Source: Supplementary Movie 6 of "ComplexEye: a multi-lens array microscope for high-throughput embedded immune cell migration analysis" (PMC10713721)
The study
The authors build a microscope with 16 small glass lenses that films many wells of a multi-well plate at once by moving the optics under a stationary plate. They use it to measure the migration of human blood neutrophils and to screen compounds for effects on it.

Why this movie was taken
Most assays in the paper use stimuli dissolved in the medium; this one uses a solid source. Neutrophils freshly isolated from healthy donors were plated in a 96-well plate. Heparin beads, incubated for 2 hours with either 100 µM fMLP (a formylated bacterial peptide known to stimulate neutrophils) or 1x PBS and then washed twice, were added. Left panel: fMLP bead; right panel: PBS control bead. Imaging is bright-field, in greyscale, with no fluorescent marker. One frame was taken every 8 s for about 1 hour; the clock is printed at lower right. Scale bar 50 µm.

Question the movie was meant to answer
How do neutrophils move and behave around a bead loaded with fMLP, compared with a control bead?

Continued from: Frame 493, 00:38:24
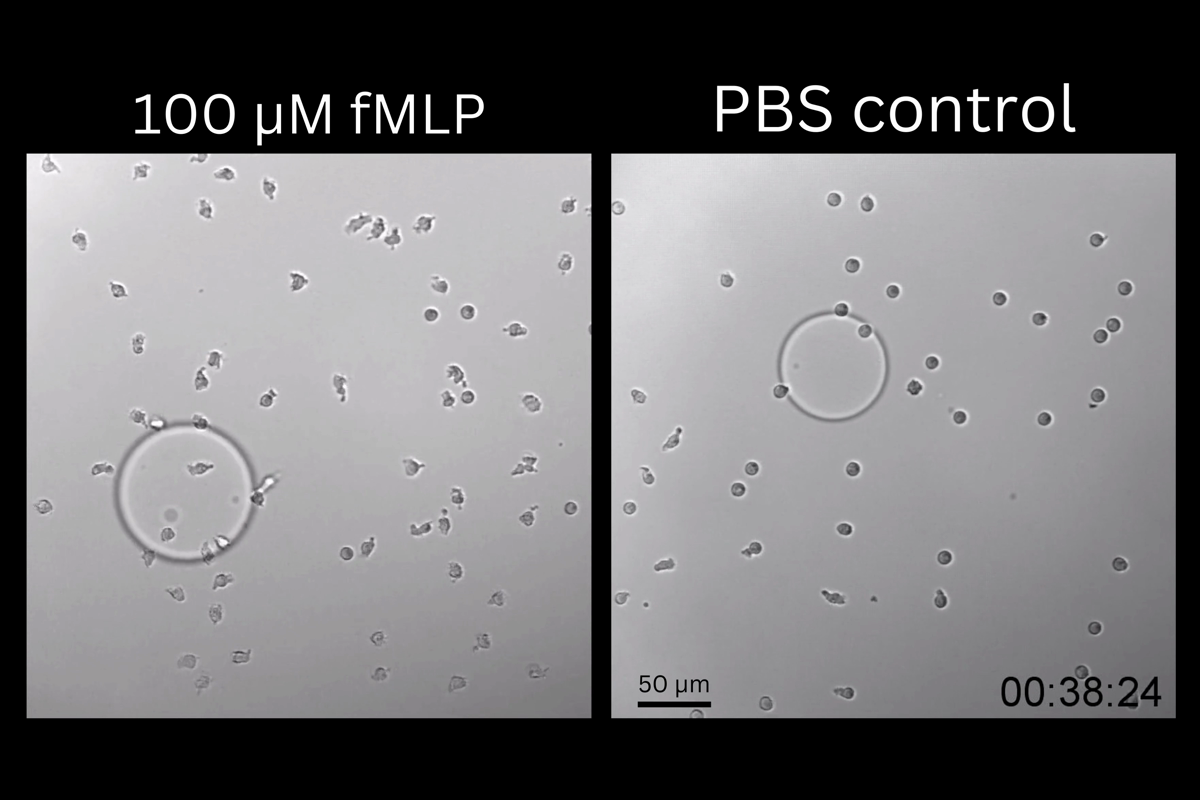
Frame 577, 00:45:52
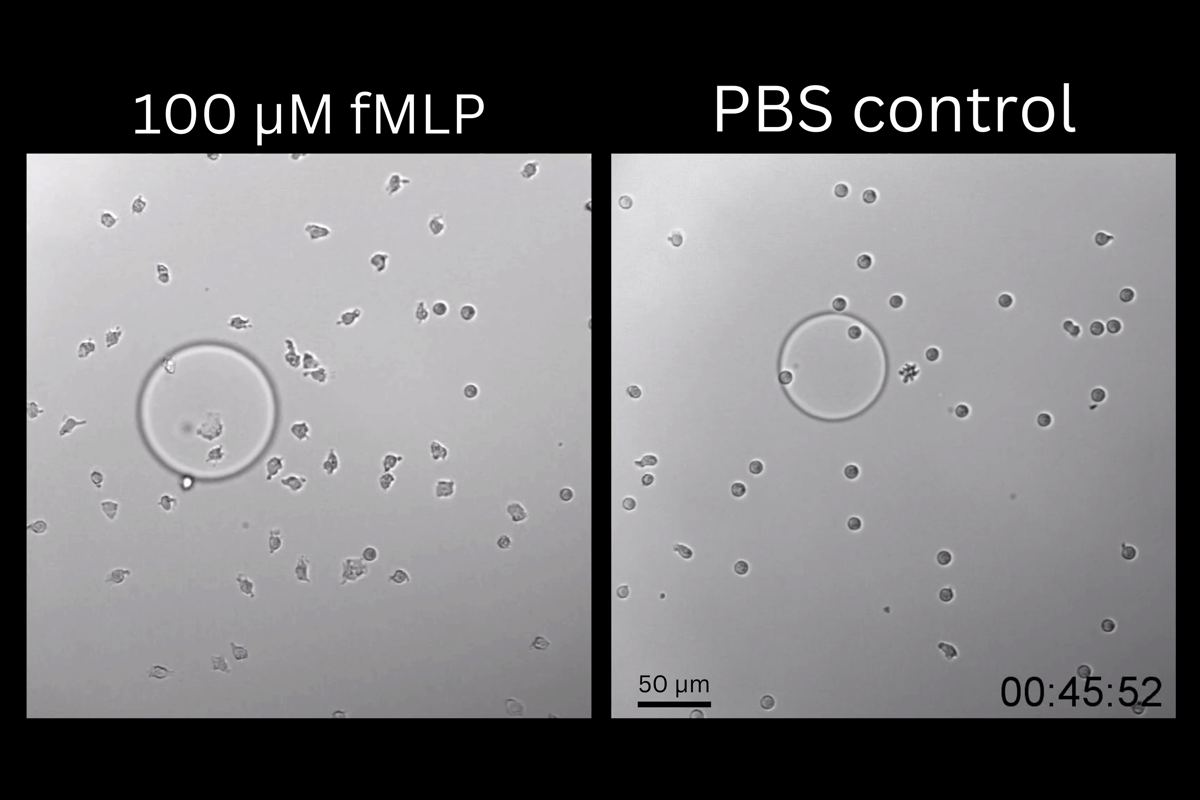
The fMLP bead sheds most of the neutrophils that ringed its rim, but not all. The elongated body detaches as the bead swings back over that edge, while bodies on two other parts of the rim persist to the end, so retention lasts minutes for some cells and is brief for others. By the end, two cells lie well beneath.

The bead travels fastest in the first five minutes, with steps of up to 14 µm in about 10 s, much faster than these cells crawl. It moves over a nearly stationary neutrophil, which then probably becomes the broad, ragged sheet beneath it. The bead then nearly stalls and creeps back, so this cell may be anchoring it, consistent with frustrated phagocytosis.

During the long run, the body on the leading rim passes inside the outline and comes into focus, while the one on the trailing rim rises outside it and brightens. An out-of-focus inclusion shifts about 9 µm forward. This favours rolling, with attached cells carried down one side and up the other.

Around the bead, about eight neutrophils lie within 30 µm of the rim, against about three for most of the first half hour. Weak attraction is possible, but the bead also moved among them.

In PBS, the bead stays fixed and most cells remain round, though one crawls more than 50 µm. Another becomes spiky and lobed without travelling, perhaps through blebbing or early death; without a marker, that is a guess.

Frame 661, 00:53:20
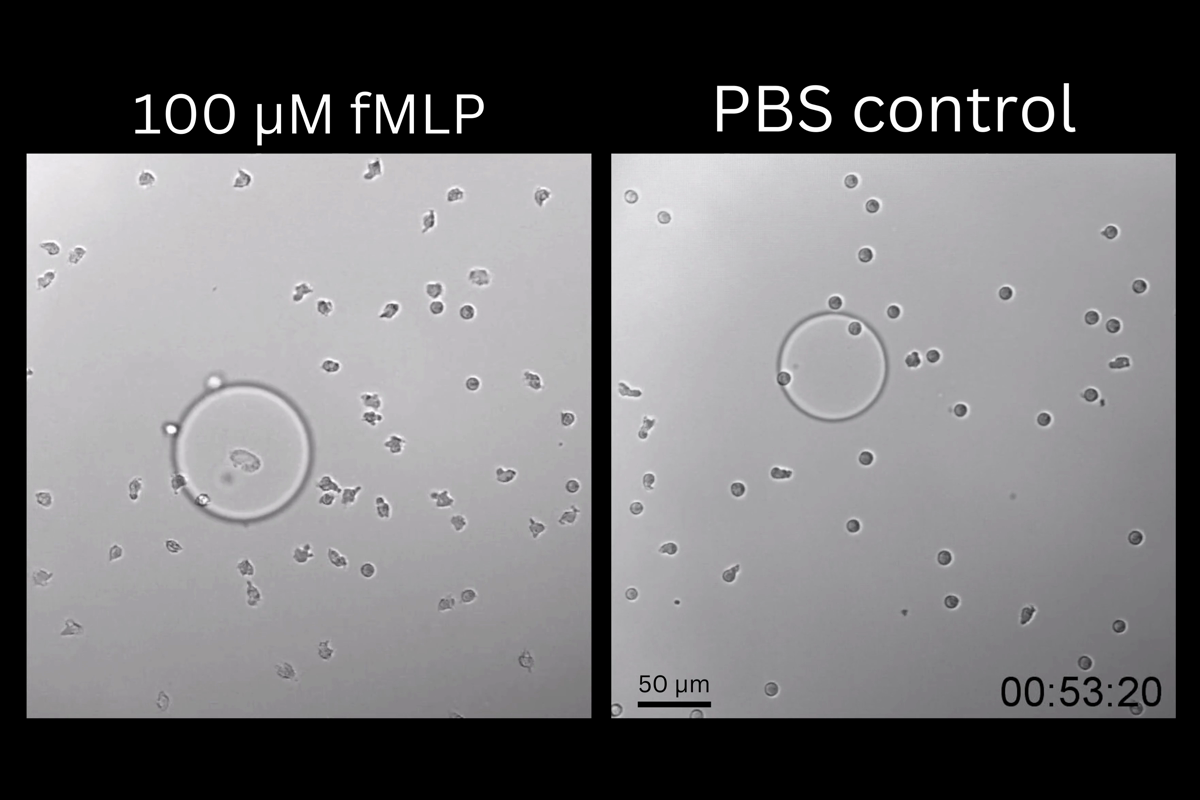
The fMLP bead keeps some neutrophils at its edge while others come and go. A bright body at the rim, probably a neutrophil on the bead's flank above focus, moves outside the outline at about 47:30 and is still attached at 53:20, even through the bead's reversals. A floor cell reaches the rim nearby at about 48 minutes, brightens and stays. On the lower edge the body that had stood outside moves in and comes into focus. The bead now travels opposite to its earlier run, so these exchanged positions again fit rolling. A cluster of about four other cells forms on the lower rim, then mostly disperses. Adhesion to peptide-coated matrix could explain this mix.

The bead travels about 35 µm net toward the large group. The spread cell beneath largely keeps pace, but as the bead backs up about 12–16 µm, that cell compacts and keeps its course; the bead then advances over it again as it flattens into an oval. Steps of 12–17 µm within about 10 s far exceed cell crawling. Traction by this cell alone is therefore insufficient; sudden release of a grip or an outside disturbance could contribute.

Beyond the bead, a loose cluster forms and loosens, and the crowding near the rim falls to about five cells, without mass recruitment.

In PBS, the bead stays fixed and most cells remain round, though several elongate. The spiky cell loses its spikes, weakening my early-death guess.

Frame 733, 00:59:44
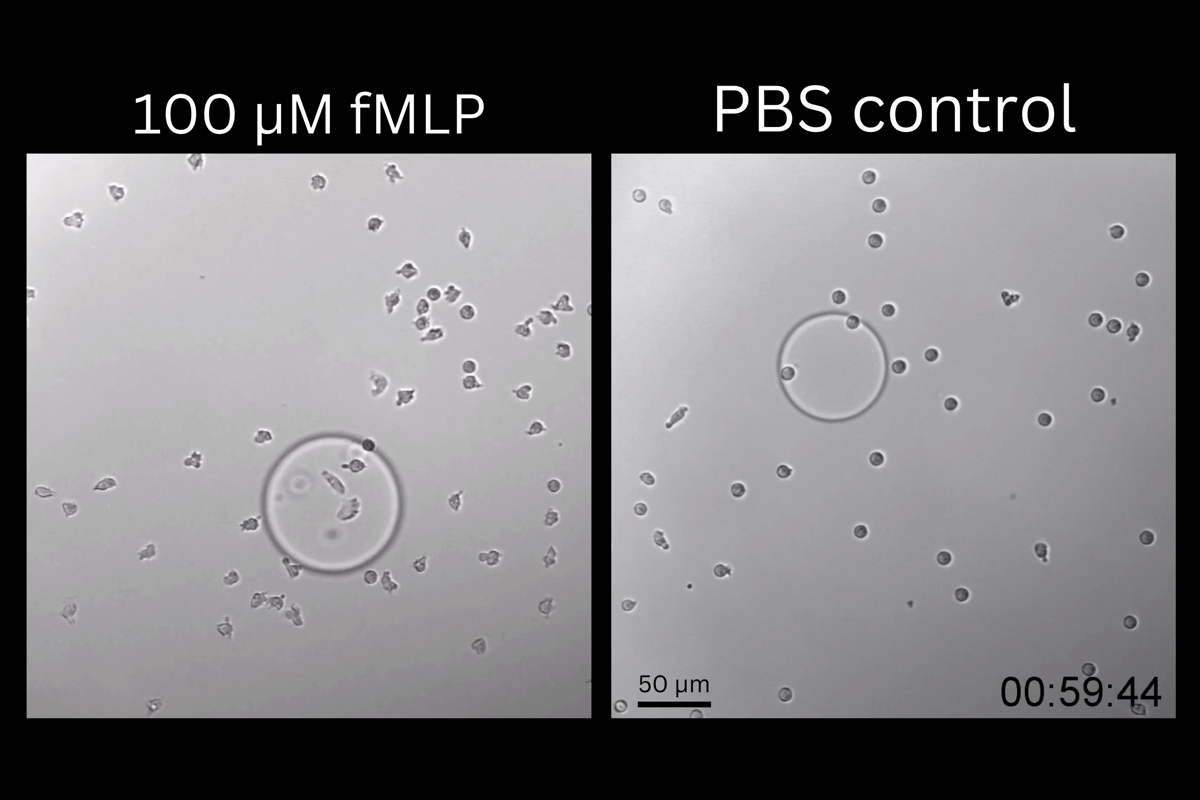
The fMLP bead now gathers neutrophils beneath its advancing side, partly because it moves over them. The bead wavers for nearly four minutes, repeatedly lurching about 12 µm and returning, then travels roughly 60 µm in the last two and a half, including one jump of about 25 µm within 11 s, while round neighbours barely move. No neutrophil here crawls that fast, so steady traction cannot account for the jumps; a suddenly released grip or outside disturbance could. One cell touches the leading edge as the bead briefly backs up. By the end, three lie beneath, one stretched thin and one ragged, and a round cell sits on the rim. None visibly keeps pace throughout.

The bright bodies leave the trailing rim and pass forward inside the outline as out-of-focus rings, and the bead's inclusion also shifts about 10 µm forward. This fits rolling, which would carry attached neutrophils up and over the bead, though they could also be climbing.

Farther off, active neutrophils bunch around motionless round ones, over 100 µm from the bead. LTB4 relay or chance could explain this, but not attraction to the bead. After nearly an hour, strong motility and local contact remain clearer than directed recruitment.

PBS neutrophils mostly stay round around a fixed bead; a few elongate or crawl, and cells remain at its rim.

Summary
Neutrophils sense fMLP mainly through FPR1. In other work, this drives actin protrusion at the front and myosin contraction at the rear. At 00:00 most fMLP-side cells were already irregular and ruffled, probably because peptide leaked before filming, while most PBS cells were round. For the whole hour the fMLP-side cells crawled (median about 8 µm/min, against under 2 in PBS), changed shape and formed loose groups that dispersed. Contact with the bead was local and changeable: about five cells lay beneath or at its edge at 11–14 min and again around 31 min, several bodies ringed its rim at 38:24, and three cells lay beneath at 59:44. Some neutrophils stayed attached to the bead's flank for many minutes, and one rim site was occupied almost continuously from about 16:20 to 40:40. The fMLP bead wandered, reversed, and ended roughly 105 µm from its start. Attached bodies and an inclusion shifted as expected if it mostly rolled. A stretched cell moved with it at 16:00–23:28, but elsewhere it passed over cells and jumped up to 25 µm in 11 s, so steady traction is not enough. The PBS bead stayed fixed; its cells mostly stayed round, with a few polarizing or crawling.

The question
The movie answers partly. Neutrophils near the fMLP bead are much more polarized and motile than the controls throughout. They also spread beneath the bead and hold its edge (23:28, 38:24, 53:20), whereas PBS-bead contacts stay few and mostly round. The authors describe recruitment to the fMLP bead; this clip alone does not establish it. Tracked cells within 80 µm of the bead's edge show no net movement toward it (mean 0.5 ± 0.3 µm/min away). Crowding within 30 µm of the rim did rise, from about three cells in most of the first 36 minutes to about eight at 39–48 min, then fell to about five or six; PBS stayed near four. Weak attraction could contribute, but the moving bead also makes its own contacts. Chemokinesis fits best. One bead per condition, unequal cell numbers and a larger fMLP bead limit the comparison.

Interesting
1. The fMLP bead rolls about while the PBS bead does not. Neutrophils may pull it in a form of frustrated phagocytosis, and one spread into a broad sheet beneath it within about 10 s (22:24). Confidence is moderate for rolling and low for traction, because the jumps outpace crawling, the 15:44 lurch came with a field offset that a knock could cause, and looser settling could also matter. Test with β2-integrin or myosin II blockade, cell-free fMLP beads, size-matched beads and traction force imaging.

2. A few fMLP-side neutrophils stay round and nearly still, one of them within about 2 µm after the field offset, while active cells bunch near some of them at 59:44. They could be non-responders, dying cells or contaminating leukocytes, and the bunching could be LTB4 signalling or chance. The stillness is clear; its cause is not. Test with viability, CD16 and FPR1 stains, and with LTB4-receptor blockade.

3. Neutrophils leave the floor for the fMLP bead's flank: cells beneath it brighten at the edge and stay outside the rim for minutes (7:28, 16:00–23:28, 31–38 min, 47–53 min). Adhesion to surface peptide or heparin matrix could hold them while rolling carries them up, or they could climb. Confidence is moderate for attachment and low for the cause. Test with labelled cells in 3D and an FPR1 antagonist.

